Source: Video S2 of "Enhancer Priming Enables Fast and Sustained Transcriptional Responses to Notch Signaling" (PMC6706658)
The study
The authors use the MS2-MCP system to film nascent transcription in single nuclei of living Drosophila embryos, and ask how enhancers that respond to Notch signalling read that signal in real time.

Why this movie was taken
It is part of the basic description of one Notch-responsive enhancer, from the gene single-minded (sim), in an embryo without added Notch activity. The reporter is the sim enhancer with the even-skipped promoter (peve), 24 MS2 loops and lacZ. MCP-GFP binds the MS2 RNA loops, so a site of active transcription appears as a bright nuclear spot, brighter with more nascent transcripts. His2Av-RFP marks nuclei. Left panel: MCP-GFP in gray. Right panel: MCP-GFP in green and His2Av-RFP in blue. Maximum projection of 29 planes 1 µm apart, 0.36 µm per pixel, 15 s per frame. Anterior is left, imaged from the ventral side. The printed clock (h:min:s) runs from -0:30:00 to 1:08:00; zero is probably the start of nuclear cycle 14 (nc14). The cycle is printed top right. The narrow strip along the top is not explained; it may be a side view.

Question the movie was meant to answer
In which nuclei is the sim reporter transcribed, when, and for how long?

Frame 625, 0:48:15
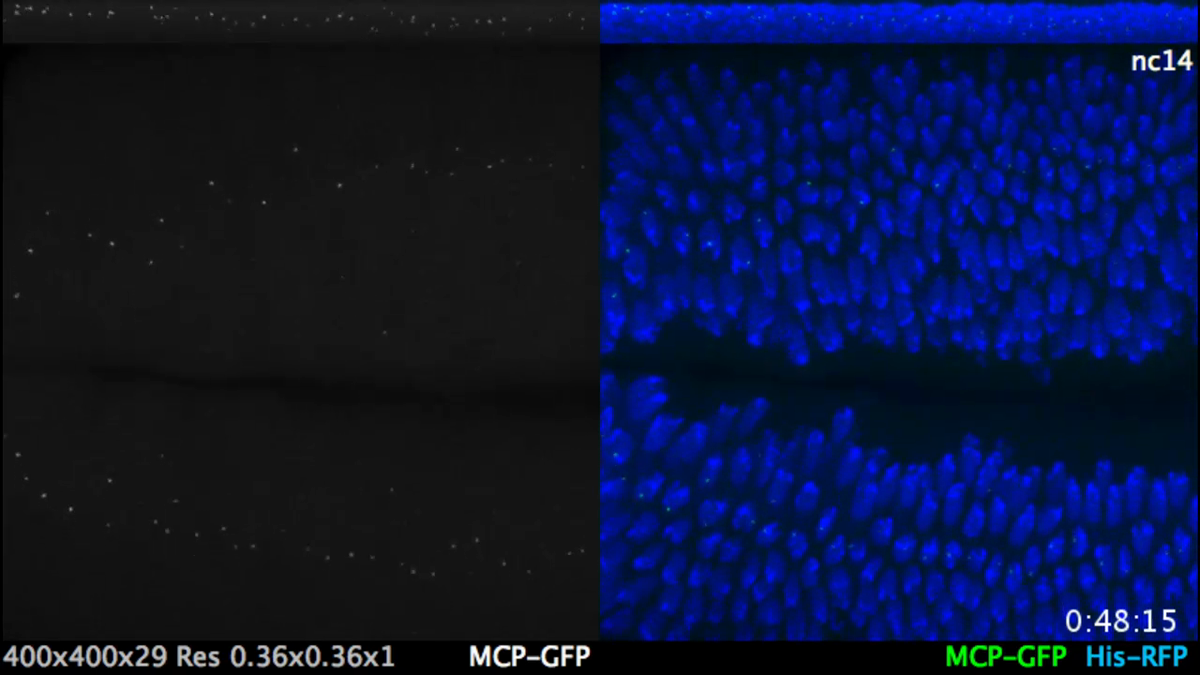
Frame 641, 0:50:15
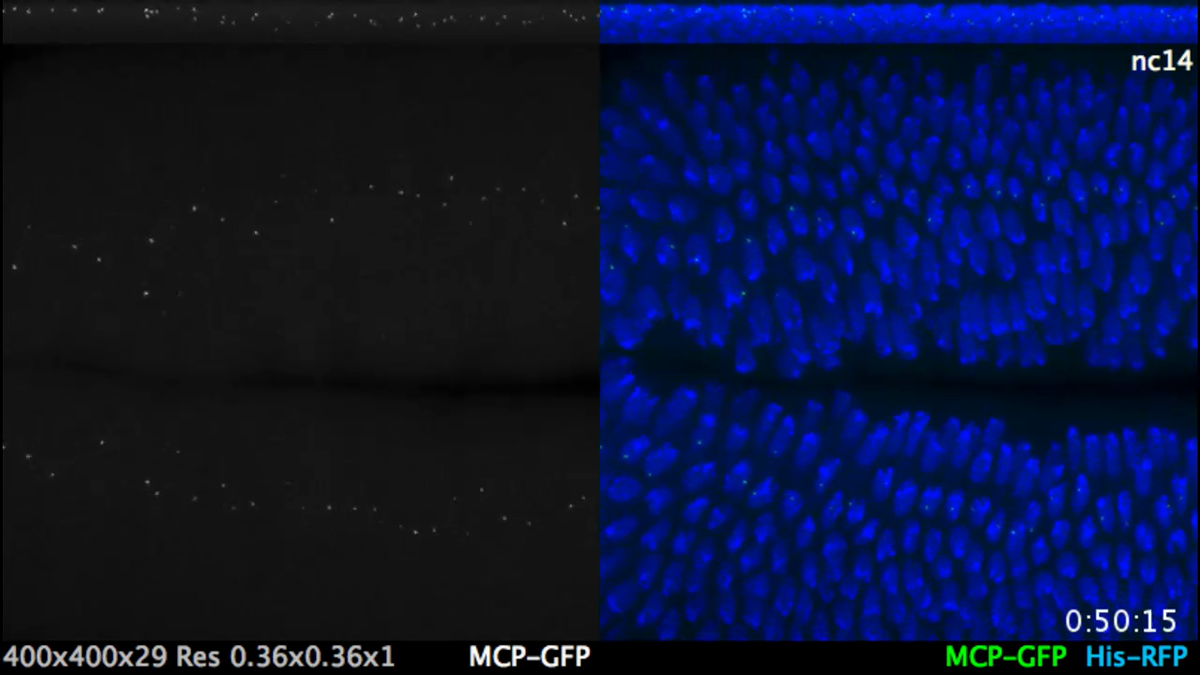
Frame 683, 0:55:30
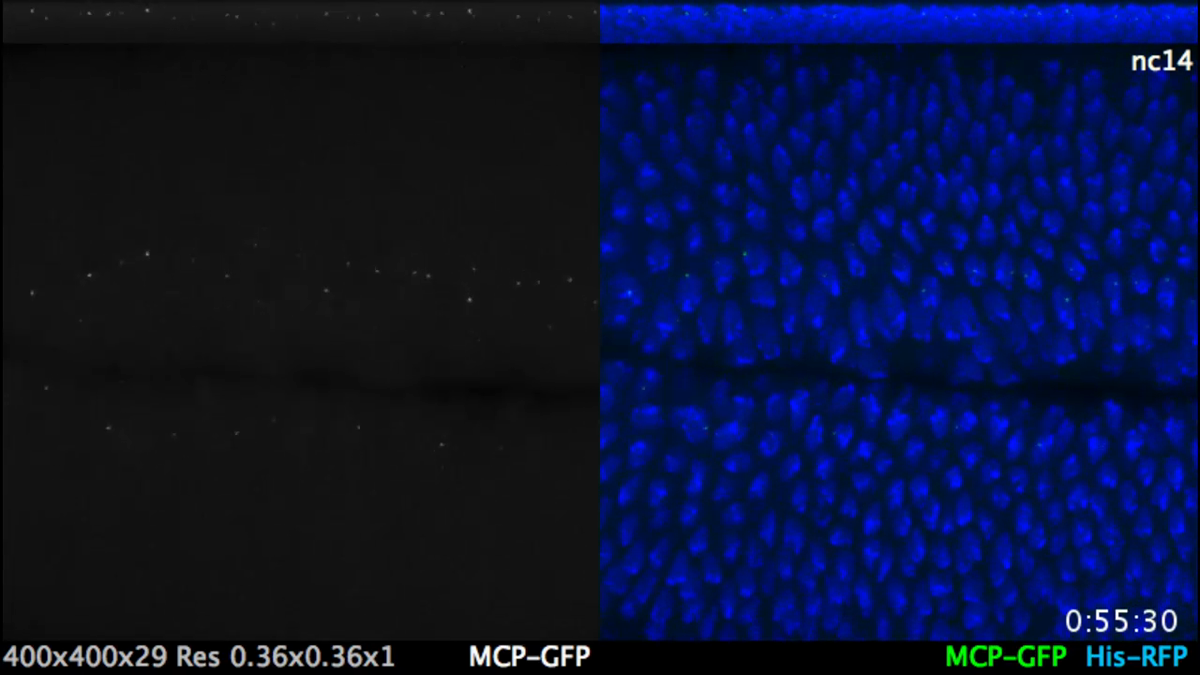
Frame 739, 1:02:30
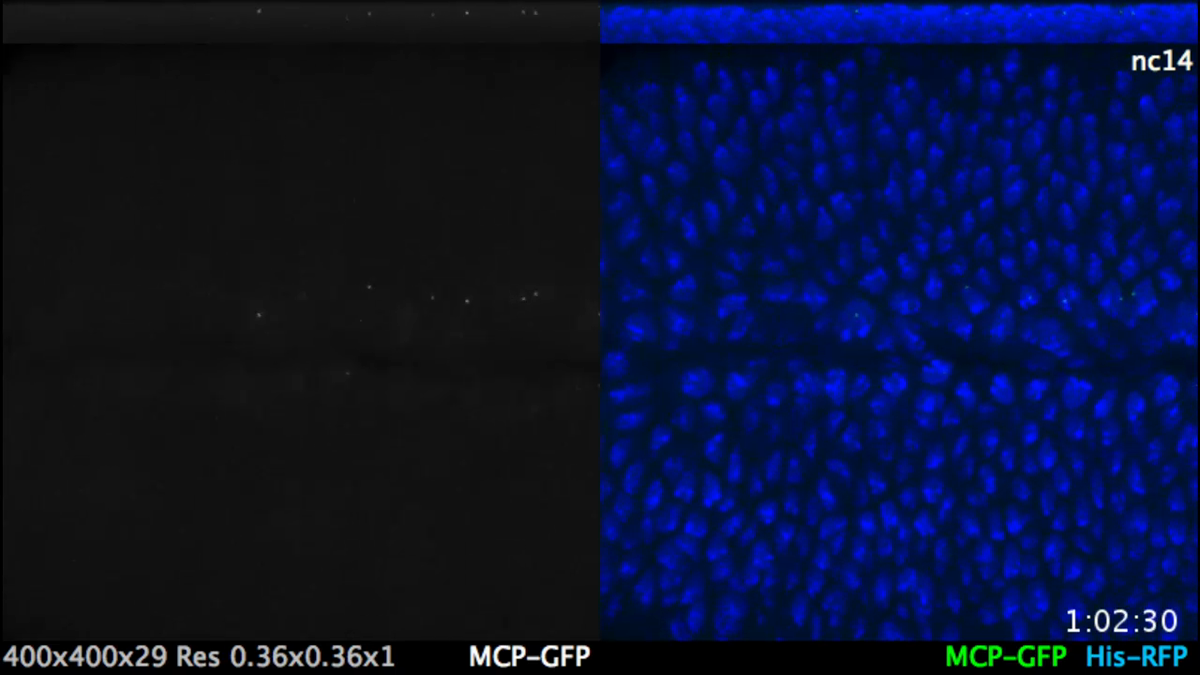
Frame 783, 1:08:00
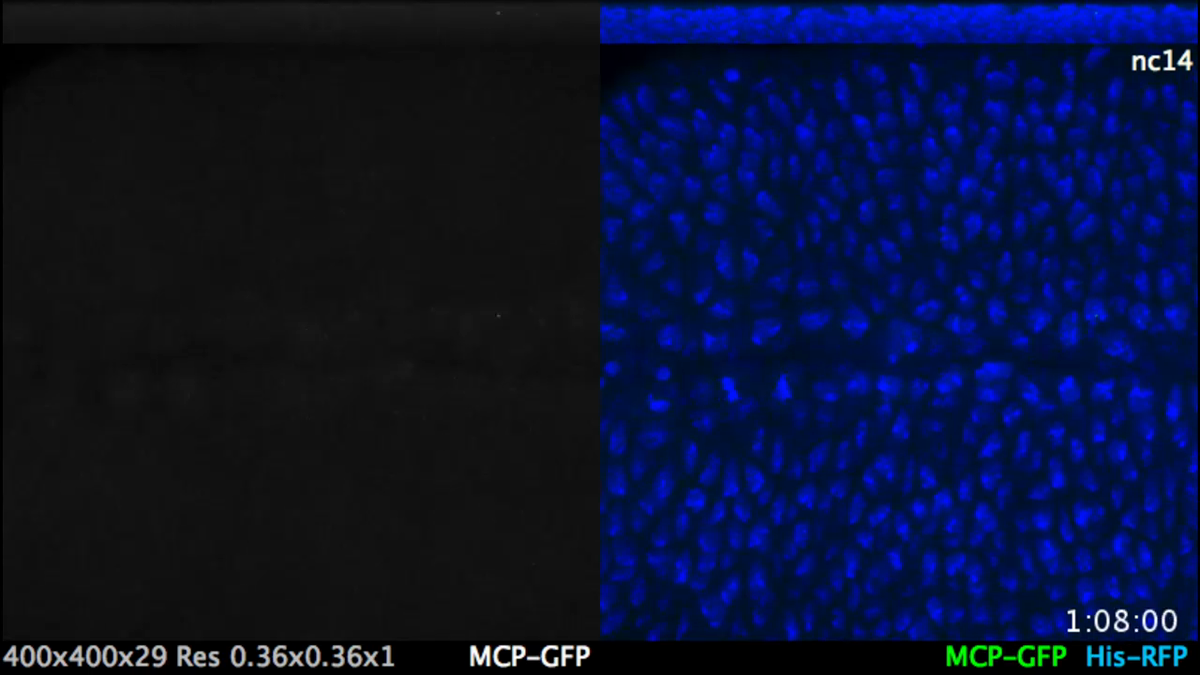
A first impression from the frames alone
Reporter shut-off seems to track local furrow closure: the nearer row goes first, then the farther row from anterior to posterior. Seen: the row closer to the cleft loses most MCP-GFP spots from about 0:52 to 0:56. The farther row thins later, and its last spots are mainly in the posterior, where the cleft stays open longest (0:59:30 to 1:05). Nuclei remain visible and undivided where most spots vanish. Inference: each nucleus may switch off when its own contact with Delta-bearing mesoderm is lost or remodelled, so one local tissue-geometry rule could explain both the left-right and the anterior-posterior order. Alternatives are a fixed transcription duration with staggered starts, loss of Dorsal or Twist, or poorer detection as the lips tilt. Anterior sites start only slightly earlier, so start time alone may not explain the order, but this has not been measured per nucleus.

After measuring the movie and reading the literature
One of two gene-active cell rows stops first
In one fly embryo folding its belly tissue inward, the two matching rows of cells that switch on a Notch-driven reporter did not switch off together: the row nearer the fold stopped about 5-7 minutes sooner, but its switch-off did not follow where and when the fold itself closed.

The mesectoderm is two rows of cells flanking the mesoderm. Notch, activated by mesodermal Delta, drives the sim reporter there, and the rows meet at the midline after the mesoderm folds in. The first reader saw the nearer row go silent first, then the farther row from anterior to posterior, and proposed that each nucleus stops when the furrow closes beside it. Direct tests of that cause (Delta contact, blocked invagination) cannot be made on these movies.

The row difference is real in this one embryo. Both rows reach about 29 spots per frame, but the nearer (lower) row halves at 53.5 min and the upper at 58.5. Tracked sites end at a median of 54.5 versus 61.5 min (n=22, 17; p=0.003). It is absent in the anterior third (p=0.66). The anterior-to-posterior order holds in the upper row only (rho=0.66). The lower row is only slightly deeper and its surviving spots are well above threshold, so lost detection is unlikely to be the whole account.

The closure rule fails its available test in the lower row. Both lips border the same cleft, which closes from about 48 min anteriorly to 63 min posteriorly. In the posterior third the lower row stops at 53 min while that cleft is open, and the upper row continues to about 67. Lower-row off-times do not follow closure (rho=-0.32, p=0.14). For the rule: upper-row off-times do correlate with closure, inseparably from position, and both rows end at a similar seam distance in this embryo (17.8 and 16.4 um). Contact loss on one lip is not excluded.

Elsewhere the half-times follow the same row order in three of four movies and reverse in mmc5. Per-track differences are significant in one of four, mmc7, where the lower row is clearly deeper and dimmer. The first, rejected tracking even gave a significant reversal in mmc5. The anterior-posterior order repeats in none. In all five embryos the furrow opens low in the frame, so seam distance, image side, tilt and imaging history cannot be separated. mmc2 is the best hint of biology, with matched depth and half-times of 60.5 and 66.5 min, but p=0.15.

The paper already reports that transcription ends less synchronously than it starts, mostly through differences between cells. The figures I opened (1, 2, S1) do not split ends by row or furrow; Figs 3-7 were not opened. Later work links gastrulation to a rise in transcription, not to shut-off.

I conclude that this is a measured but mounting-confounded example of known end-time variability, and that local closure is not supported as its cause.

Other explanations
1. Furrow closure or approach to the seam ends signalling (first reader's rule), about 15%. For: main upper-row off-times correlate with GFP cleft closure (n=17, rho=0.57, p=0.016) and with distance from the seam at 50.5 min (rho=0.59, p=0.012); in main both rows end at a similar seam distance (median 17.8 um lower, 16.4 upper), which favours a seam-distance version; the nearer row is first by half-time in 4 of 5 movies. Against: the cleft closes from about 48 min (anterior) to 63 (posterior), but lower-row off-times do not follow it (n=22, rho=-0.32, p=0.14); in the posterior third the lower row stops at 53 min, about 7-10 min before the adjacent cleft closes, while the opposite lip goes to 67. Closure measured from the histone gap correlates with neither row (rho=0.27, p=0.29; 0.00, p=0.99). Seam distance does not predict off-time within the lower row of main or significantly in any other movie, and end distances differ between rows in mmc4, mmc5 and mmc7 (ectopic cells included). Contact is not visible.
2. Poorer detection as the lips tilt, alone: about 12%. Plausible in mmc7; weak in main and mmc2.
3. True body-side or row-specific end of signalling, about 10%. Mounting confounded; image flips undocumented.
4. Fixed duration with staggered onset, about 8%. Main upper row on/off rho=0.39, p=0.13; lower-row onset not visible.
5. Loss of Dorsal/Twist, or mitosis, about 5%. Nuclei look undivided when lower spots vanish; factors not imaged.

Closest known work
Nearest opened: PMC6706658 (source): same reporter, less synchronous and extrinsically variable ends. New here is only the split by row and the test against cleft closure, in one embryo.
PMC9183233 (opened, keyword passages): same group; gastrulation movements raise m5/m8 transcription, delayed or absent when gastrulation is perturbed; length of contact with mesoderm did not differ between cells that do or do not increase; activity persists in most mesectoderm cells until division. Differs: concerns the rise, not row-ordered shut-off.
PMC8543148 (opened, passages): membranes and adherens junctions affect m5/m8 levels; not shut-off.
PMC8441390 (opened, one Methods hit): optogenetic NICD and desensitisation; no row comparison seen.
PMC6893285 (listing only): optogenetic Delta inhibition.
Searches on shut-off with furrow closure and on left-right furrow asymmetry returned no match.

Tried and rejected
First tracking fragmented in the fast movement and counted every fragment ending after 46 min; it gave no row difference in mmc2 (p=0.81) and mmc7 (p=0.66), p=0.057 in mmc4, and the opposite order in mmc5 (upper 53.4, lower 56.5, p=0.0001). It was replaced by flow-guided tracking. There mmc2 tracks break near 52-54 min (upper 53.0, lower 52.3, p=0.68, only 3 lower), so mmc2 was re-gated at 57 min (p=0.15, software default sidedness). A first detection call returned nothing and was rerun. Histone gap width was noisy; GFP cleft darkness was preferred, a choice made after seeing both. Ectopic-NICD movies mix neurectoderm and mesoderm spots into the 'rows'. Photobleaching was not modelled.

